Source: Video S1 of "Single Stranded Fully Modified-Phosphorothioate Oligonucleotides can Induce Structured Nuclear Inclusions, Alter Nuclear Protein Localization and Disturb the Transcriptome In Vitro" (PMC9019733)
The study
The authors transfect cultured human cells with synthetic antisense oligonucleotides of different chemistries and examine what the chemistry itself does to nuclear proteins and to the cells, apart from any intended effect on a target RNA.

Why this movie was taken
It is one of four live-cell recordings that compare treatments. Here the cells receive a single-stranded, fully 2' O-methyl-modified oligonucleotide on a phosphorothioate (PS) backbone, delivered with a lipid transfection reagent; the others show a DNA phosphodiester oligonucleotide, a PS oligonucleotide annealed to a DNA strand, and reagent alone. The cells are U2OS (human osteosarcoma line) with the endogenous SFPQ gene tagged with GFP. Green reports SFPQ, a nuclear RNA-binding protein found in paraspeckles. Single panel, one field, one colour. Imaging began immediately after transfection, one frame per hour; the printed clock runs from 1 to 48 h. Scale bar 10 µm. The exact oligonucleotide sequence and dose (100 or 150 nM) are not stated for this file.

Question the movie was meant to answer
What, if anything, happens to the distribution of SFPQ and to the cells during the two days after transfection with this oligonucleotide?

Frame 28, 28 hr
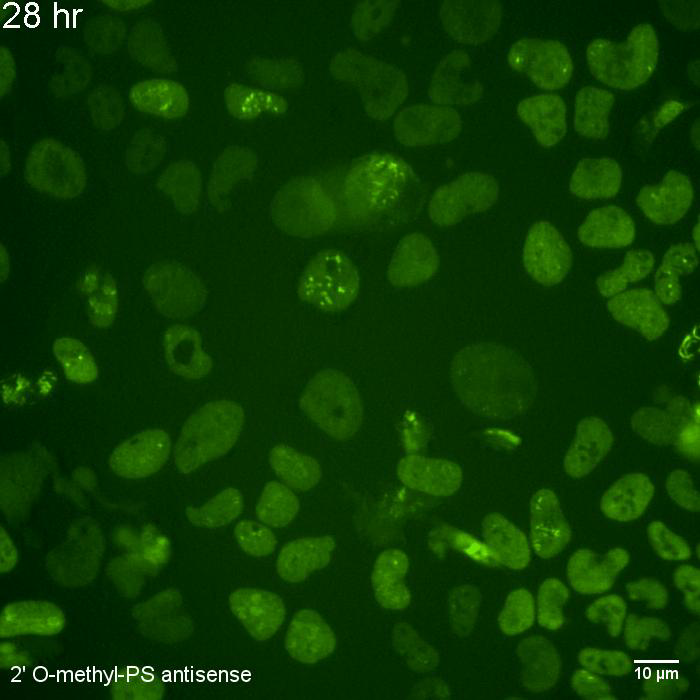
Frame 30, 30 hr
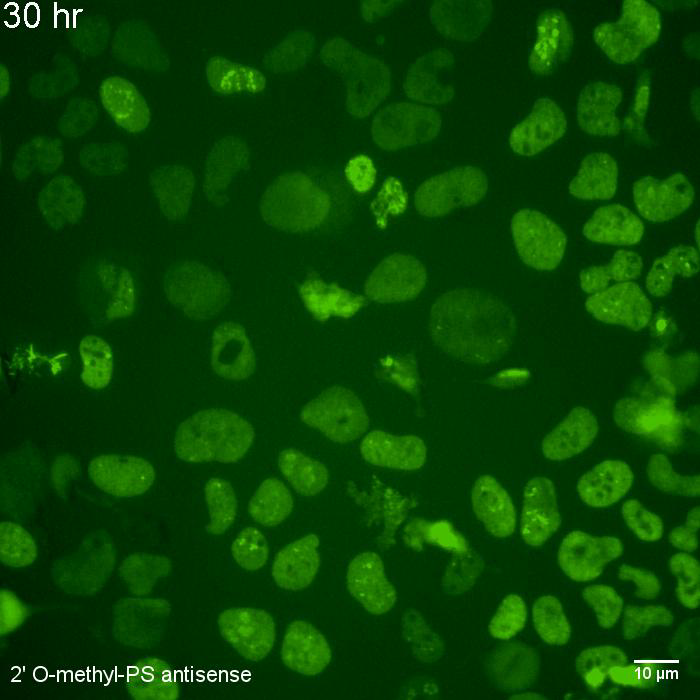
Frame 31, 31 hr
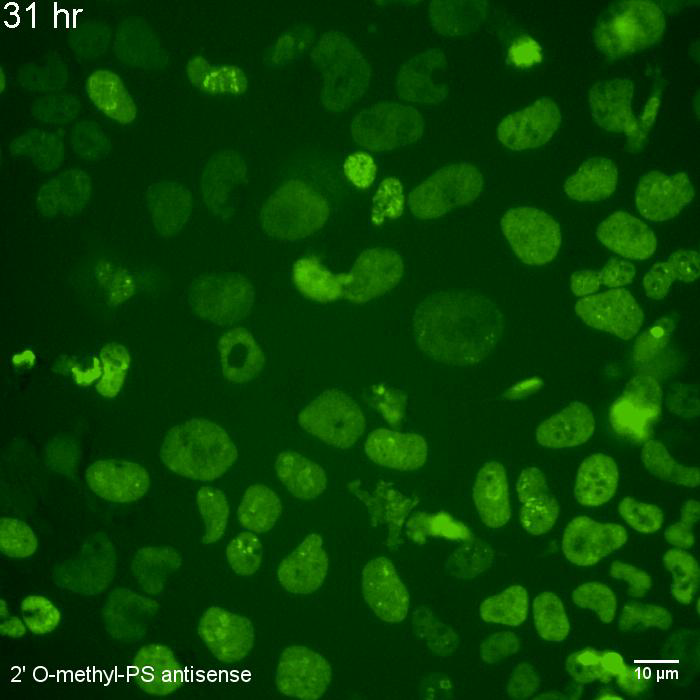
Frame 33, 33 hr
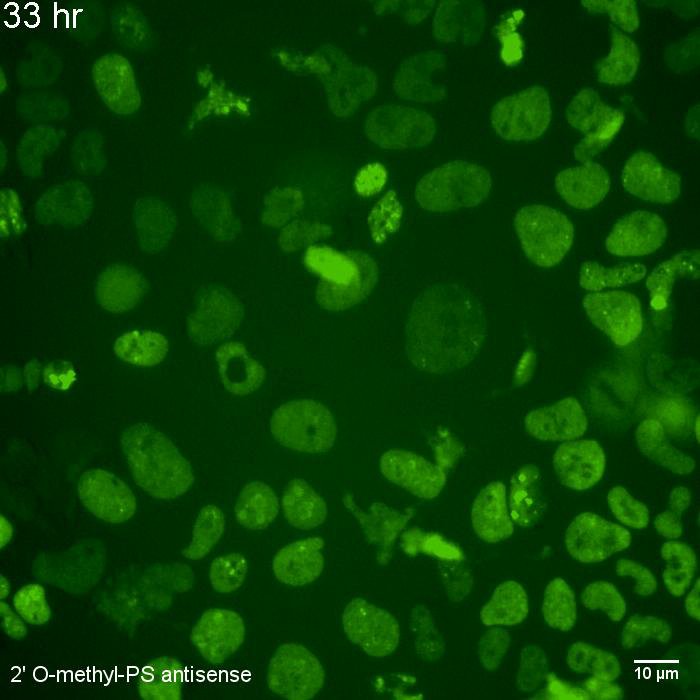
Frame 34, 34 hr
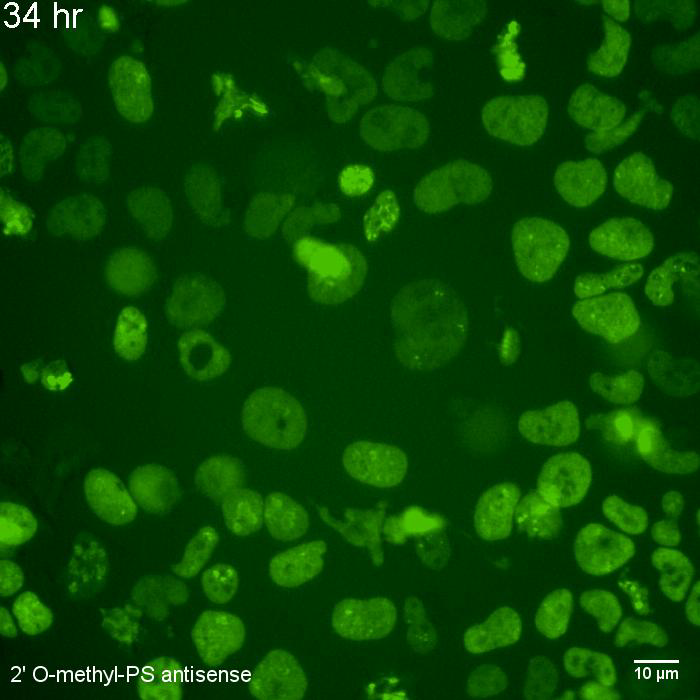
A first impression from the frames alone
A granule-filled nucleus that collapsed to a thin sliver appears to re-expand and regain smooth, diffuse SFPQ. Seen: a dim nucleus fills with granules by 25 h, shrinks to a beaded arc at 26-27 h and becomes a thin bright lens at 28-35 h. The notes treat it as a narrow remnant. By 37-38 h an object on the same slow path is a small bean with a smoother interior, and it remains a small, mostly diffuse oval to 48 h. Inference: either the collapse was reversible, with assemblies dissolving and the nucleus re-expanding (anastasis-like recovery), or the lens was a nucleus tipped on edge in a retracted cell that later respread. Either reading means that a loaded, narrowed nucleus is not necessarily dead, so deaths may be overcounted. Nothing in the background predicts recovery.

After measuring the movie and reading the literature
Collapsed nucleus turns smooth; survival is unproven
One drug-loaded cell nucleus shrank to a bright sliver and over about ten hours became smooth and somewhat wider again while keeping its fluorescent protein, but nothing in the movie can show whether it was alive, and at least one other collapsed nucleus also turned smooth.

Whether this cell lived cannot be tested here: the movie has one colour, one plane, and no DNA, caspase or permeability marker. What can be tested is whether the same object collapsed and then became smooth. It did, in one of one object.

Followed through every hour, a dim nucleus fills with granules at 25 h, becomes a beaded arc at 26-27 h, then a lens with a bright strip and thin green tails, and from 39 h a small smooth bean. Its GFP, measured against ordinary nuclei in the same frame, stays at about 530-620 after collapse, against 607-694 at 20-24 h. Interior variation goes from 0.16 to 0.42 and back to 0.17-0.20, and area regains 26-33% at each of three cuts. Whether size fully recovers depends on the cut: the last area is 62%, 73% or 96% of the starting area. The lowest cut suits the dim starting nucleus best, so I favour a deficit, but it is not firm.

Does smoothness mean recovery? Another nucleus, X, collapsed to a spiky mass and became smooth while staying compact and bright. I infer that it was dying. A second, Y, also looked smooth, but only in frames whose display ceiling was lower, so I do not count it. A Video 3 lens widened from 629 to 1095 px, stayed spotted, and was gone by 37 h. Other loaded remnants kept filaments or networks for hours. Smoothing is therefore one possible fate, of unknown frequency.

Evidence for life is mixed. GFP was kept for over twenty hours, the object moved more than the median nucleus in every step, and its outline changed at 41, 42 and 44 h before becoming nearly fixed at 45-48 h. It also drifts with, and around, a giant neighbour, so it could be carried. The green tails suggest SFPQ outside the nucleus. A flat sheet turning face-on would keep total GFP constant while peak brightness fell; loss of the beads argues against this as the whole cause, but one plane cannot exclude it.

The paper shows compaction, caspase activation and loss (Fig. 6A), stills that miss this transition (Fig. 2E; Fig. S3), and speculates that inclusions are irreversible. Recovery from nuclear condensation is known after washing out a stimulus; here nothing is known to have been washed out.

I put a dead or damaged remnant at about 50%, survival at 20% and tilt at 20%. What remains is narrow: compacted SFPQ can lose its granular look again, so a smooth small nucleus at 48 h may hide an earlier collapse. That deaths are overcounted is not shown. Viability and DNA dyes with z-stacks would settle it.

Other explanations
A. Living but damaged cell with partial recovery, anastasis-like (about 20%). For: conserved GFP, displacement above the field median, shape change at 41-44 h, texture back near baseline. Against: no clear nucleoli, respreading or division seen; X also became smooth; size recovery depends on the cut. Decisive test (viability and caspase dyes) not available.

B. Rotation of a flat sheet from edge-on to face-on, in a live or dead cell (about 20%). For: strip along one edge; integrated GFP constant while peak falls and minor axis grows from about 19 to 25-28 px. Against: the dim body already had nearly the same outline, and a face-on sheet should still show the 25 h beads, whereas interior variation fell to 0.17 against 0.16 before granules. One focal plane cannot exclude it.

C. Identity swap (under 3%). Against: every frame links; shape, tails and integrated GFP carry over.

D. Display or focus as the whole explanation (under 5%). For: display changes at frames 30 and 35. Against: same-frame ratios keep the change, and it continues at 35-39 h without a similar jump.

E. Passenger on the giant neighbour (bears on A, not exclusive). Hourly steps correlate 0.55 in x and in y with the giant nucleus, and the object circles it at 55-121 px. Motion therefore does not decide life or death.

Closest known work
Nearest opened: PMC9019733 (source paper). Same cells, inclusions and compaction, followed by caspase activation and loss; it describes stable inclusions, and no smoothing of a collapsed SFPQ mass in the passages read.
PMC6170572 (opened, anastasis review): HeLa cells recover from nuclear condensation and shrinkage after ethanol or staurosporine is washed out. Same outward order; here there is no washout and no death or survival marker.
PMC13385997 (opened): toxic phosphorothioate gapmers mislocalise P54nrb/NONO to nucleoli and lead to apoptosis. Same protein family; no reversal of collapse in the passages found.
PMC10329692 (not opened, search entry only): SH-SY5Y cells recover from nuclear condensation but not cytochrome c release.
Left as new: in this object, and in one other nucleus, GFP-SFPQ that had been granular and compacted became smooth again. No paper describing that was found in nine searches.

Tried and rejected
Identity swap: rejected by full-rate tracking and integrated GFP. Display change as sole cause: rejected for this object by same-frame ratios, but not excluded for nucleus Y, which is therefore dropped as support. Lasting size deficit as proof against recovery: weakened, since it is 62%, 73% or 96% of the starting area depending on the cut. Outline rigidity as proof of death: first version mostly failed to match the object; the second worked but values lie within neighbours' range and reverse at 41, 42 and 44 h. Motility as proof of life: inconclusive. Areas at 18-19 h include a touching nucleus and those of X from 33 h include an overlapping neighbour; neither was used. Not done: a systematic count of all collapsed nuclei and their fates, and frame-by-frame search of Videos 2 and 4.

